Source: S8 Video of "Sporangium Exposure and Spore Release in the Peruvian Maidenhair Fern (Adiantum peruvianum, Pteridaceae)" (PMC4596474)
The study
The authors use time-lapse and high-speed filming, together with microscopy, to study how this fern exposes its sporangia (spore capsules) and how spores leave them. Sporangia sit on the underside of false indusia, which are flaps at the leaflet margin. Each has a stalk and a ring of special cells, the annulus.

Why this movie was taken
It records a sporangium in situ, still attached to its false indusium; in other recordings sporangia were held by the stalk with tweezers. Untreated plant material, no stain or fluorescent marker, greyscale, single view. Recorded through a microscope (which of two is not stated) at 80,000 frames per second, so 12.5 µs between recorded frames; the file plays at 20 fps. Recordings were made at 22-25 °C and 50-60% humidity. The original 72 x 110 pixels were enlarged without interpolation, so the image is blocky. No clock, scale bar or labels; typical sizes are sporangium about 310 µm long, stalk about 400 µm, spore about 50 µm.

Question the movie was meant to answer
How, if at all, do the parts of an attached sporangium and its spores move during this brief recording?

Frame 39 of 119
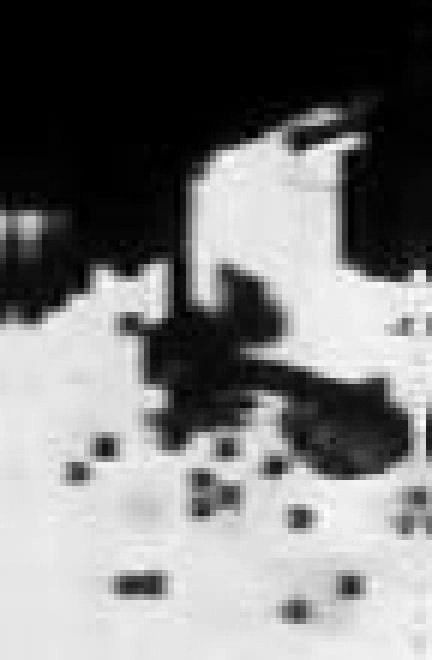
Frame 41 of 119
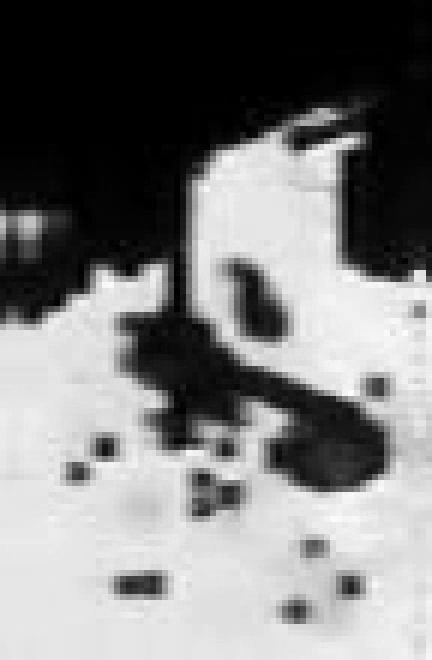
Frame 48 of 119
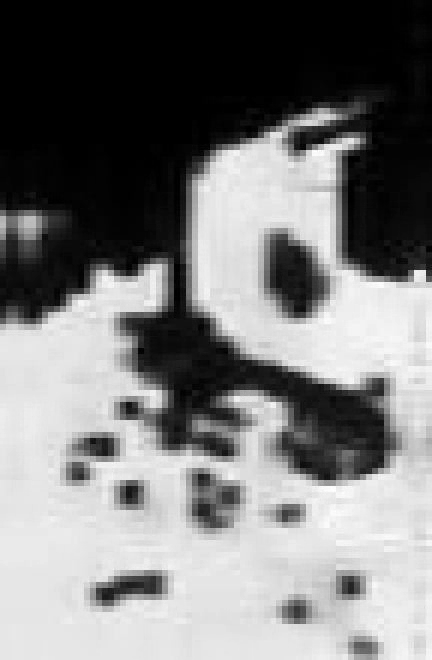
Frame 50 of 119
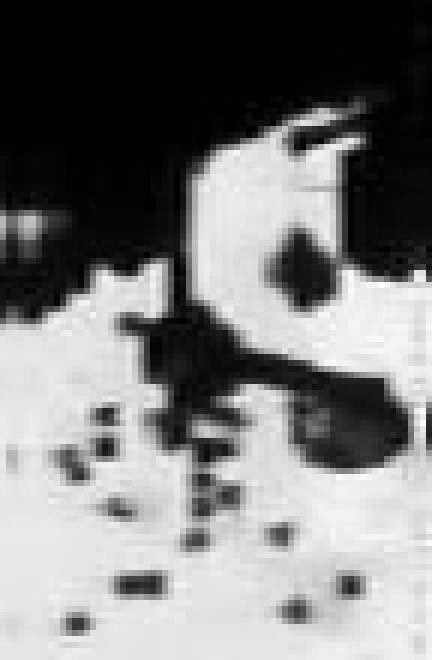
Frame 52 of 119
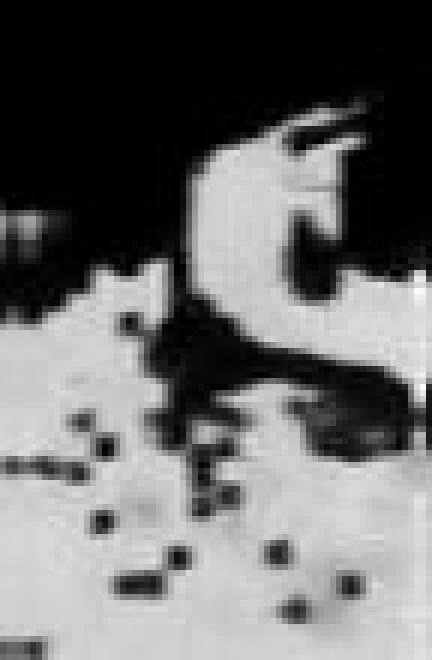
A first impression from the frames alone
Second, slower spore release at the recoil reversal. Seen: several spores leave around frames 43-50 at about 1.5-2 m/s, some toward the stalk side, on courses different from the first jet at about 5 m/s. Inference: spores still in the cups keep the velocity of the return swing when the capsule reverses, so a flexible stalk spreads dispersal over directions and times. The background gives no such role for the stalk.

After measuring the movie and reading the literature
Returning fern capsule scatters slow spores backwards
In one film of an attached fern capsule, seven slower spores leave after the first fast shot, five of them clearly backwards, and one of the seven looks as if it was already free and was hit by the returning capsule.

Two tests came out against the proposed explanation. First, if late spores simply keep the velocity of the cup that carried them, their motion should match it. Only 1 of 7 (F) does in both directions; D and E match sideways only, and A, C, G and H do not. Second, if the flexible stalk were needed, a clamped capsule should not release late. Tweezer-held S6 does: three measured spores leave its basal cup slowly, at about 0.3-1 m/s, in a process lasting about half a millisecond, and S11 shows a slow cloud. No matched clamped and free comparison exists.

What is seen in S8 is still worth describing. The capsule fires, throwing spores at about 3.5-3.8 m/s by my scale, swings back, and stops near frame 44. Seven slower spores follow at 0.65-2.8 m/s, five clearly toward the stalk side. They do not form one event at the turn: A and E are out by frame 39, C at 42-43, and D, F and G become visible at 43-46. P1, at 2 m/s, left on the first stroke, so slowness does not mark the reversal. G may have been free but hidden behind the cup.

A suggests another route. A loose spore drifts right and down between the cups in frames 34-37; the apical cup reaches it, and from there A leaves leftward at 3.0 px/frame, also gaining some downward speed. A blow from the returning cup would do this. But it is 1 of 7 spores in 1 of 6 movies, about five pixels wide, seen from one side, and touching the cup outline at the critical frame; the cup's sideways speed then could not be measured. I put it at 0.4.

Elsewhere, later slower spores occur in 5 of 5 movies, but a backward volley only in S9. Its back-projection falls while the cup is still swinging, yet separates poorly from the first volley. That the moving stalk sets direction is therefore untested.

The source paper, the nearest work I opened, already reports recoil shaking out basal spores, separate clouds and a hypothesised role for stalk bounce in S8 and S10 (Fig 7; Fig 8). The background's silence on the stalk is thus not the paper's. Figs 1-6 and the Excel data were not opened; Noblin 2012 and Llorens 2016 were not available to me. What remains is the timing and course of seven spores in one film, and one possible strike.

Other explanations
1. Retention and release at the reversal, as first written (about 15% as the whole account; plausible for F, possibly D). For: F matches and separates at the turn. Against: A and E are out before it; 4 of 7 match neither cup; A is over twice as fast sideways as any measured cup speed.

2. Ordinary staggered shedding from the basal cup, needing no stalk swing (about 15% as the whole account). For: P1 leaves slowly on the first stroke; in S6, three late spores leave at about 1.0, 0.7 and 0.3 m/s by my scale, over at least frames 3-13, about 0.5 ms; S11 has a slow basal cloud. Against: those three S6 spores go forward, whereas five of seven in S8 go backward.

3. Hidden or out-of-plane flight (about 10% for the set; likely enough for G). G's line runs back through the apical cup to near loose spores at 37-38, so it may not have been released at the turn at all.

4. Identity swap for A at 37-38 (about 30%). Against: positions run on (50.0,72.1), (47.4,74.6), (45.4,77.3), (41.6,79.7). For: it merges with the cup outline, and its downward speed also rises by about 0.55 px/frame.

5. Drift, splice or lighting artefact: excluded by static dots and a check.

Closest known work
PMC4596474 (opened; the source, nearest known): same recoil shedding, basal scatter, two clouds and the stalk-bounce hypothesis. Left as new: S8 release timing and courses for seven spores, and one possible mid-air strike.

PMC9039801 (opened by passages; review): describes the fern catapult and its brake, citing Noblin 2012, Poppinga 2015 and Llorens 2016; the passages read do not mention late backward release or the stalk.

PMC2528943 (not opened; search result): fungal discharge, different mechanism.

Noblin 2012 and Llorens 2016 did not appear in my searches and were not read.

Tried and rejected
Edge tracking of the apical cup failed in frames 30-39, where loose spores join its outline; template matching hit its x limit before about frame 39. So the cup speed at the supposed strike is missing.

S11 automatic spore lists were too fragmented for speeds.

S9 back-projection (5 um/px estimated): five backward spores, 0.8-1.9 m/s, cross cup-mouth height at frames 13.5-15.3, while the cup still swings (stop about 16-17). This test is weak and partly against me: a first-volley spore crosses that height at 13.1, two of the five cross it 11-16 px from the cup centre, and two slow spores (v7, v8) go forward, so it does not cleanly date a second release. S9 is captioned as tweezer-held though free stalk is visible.

My first wording said that D and E fit the cups and that A's downward speed barely changed; both were too strong and are corrected.

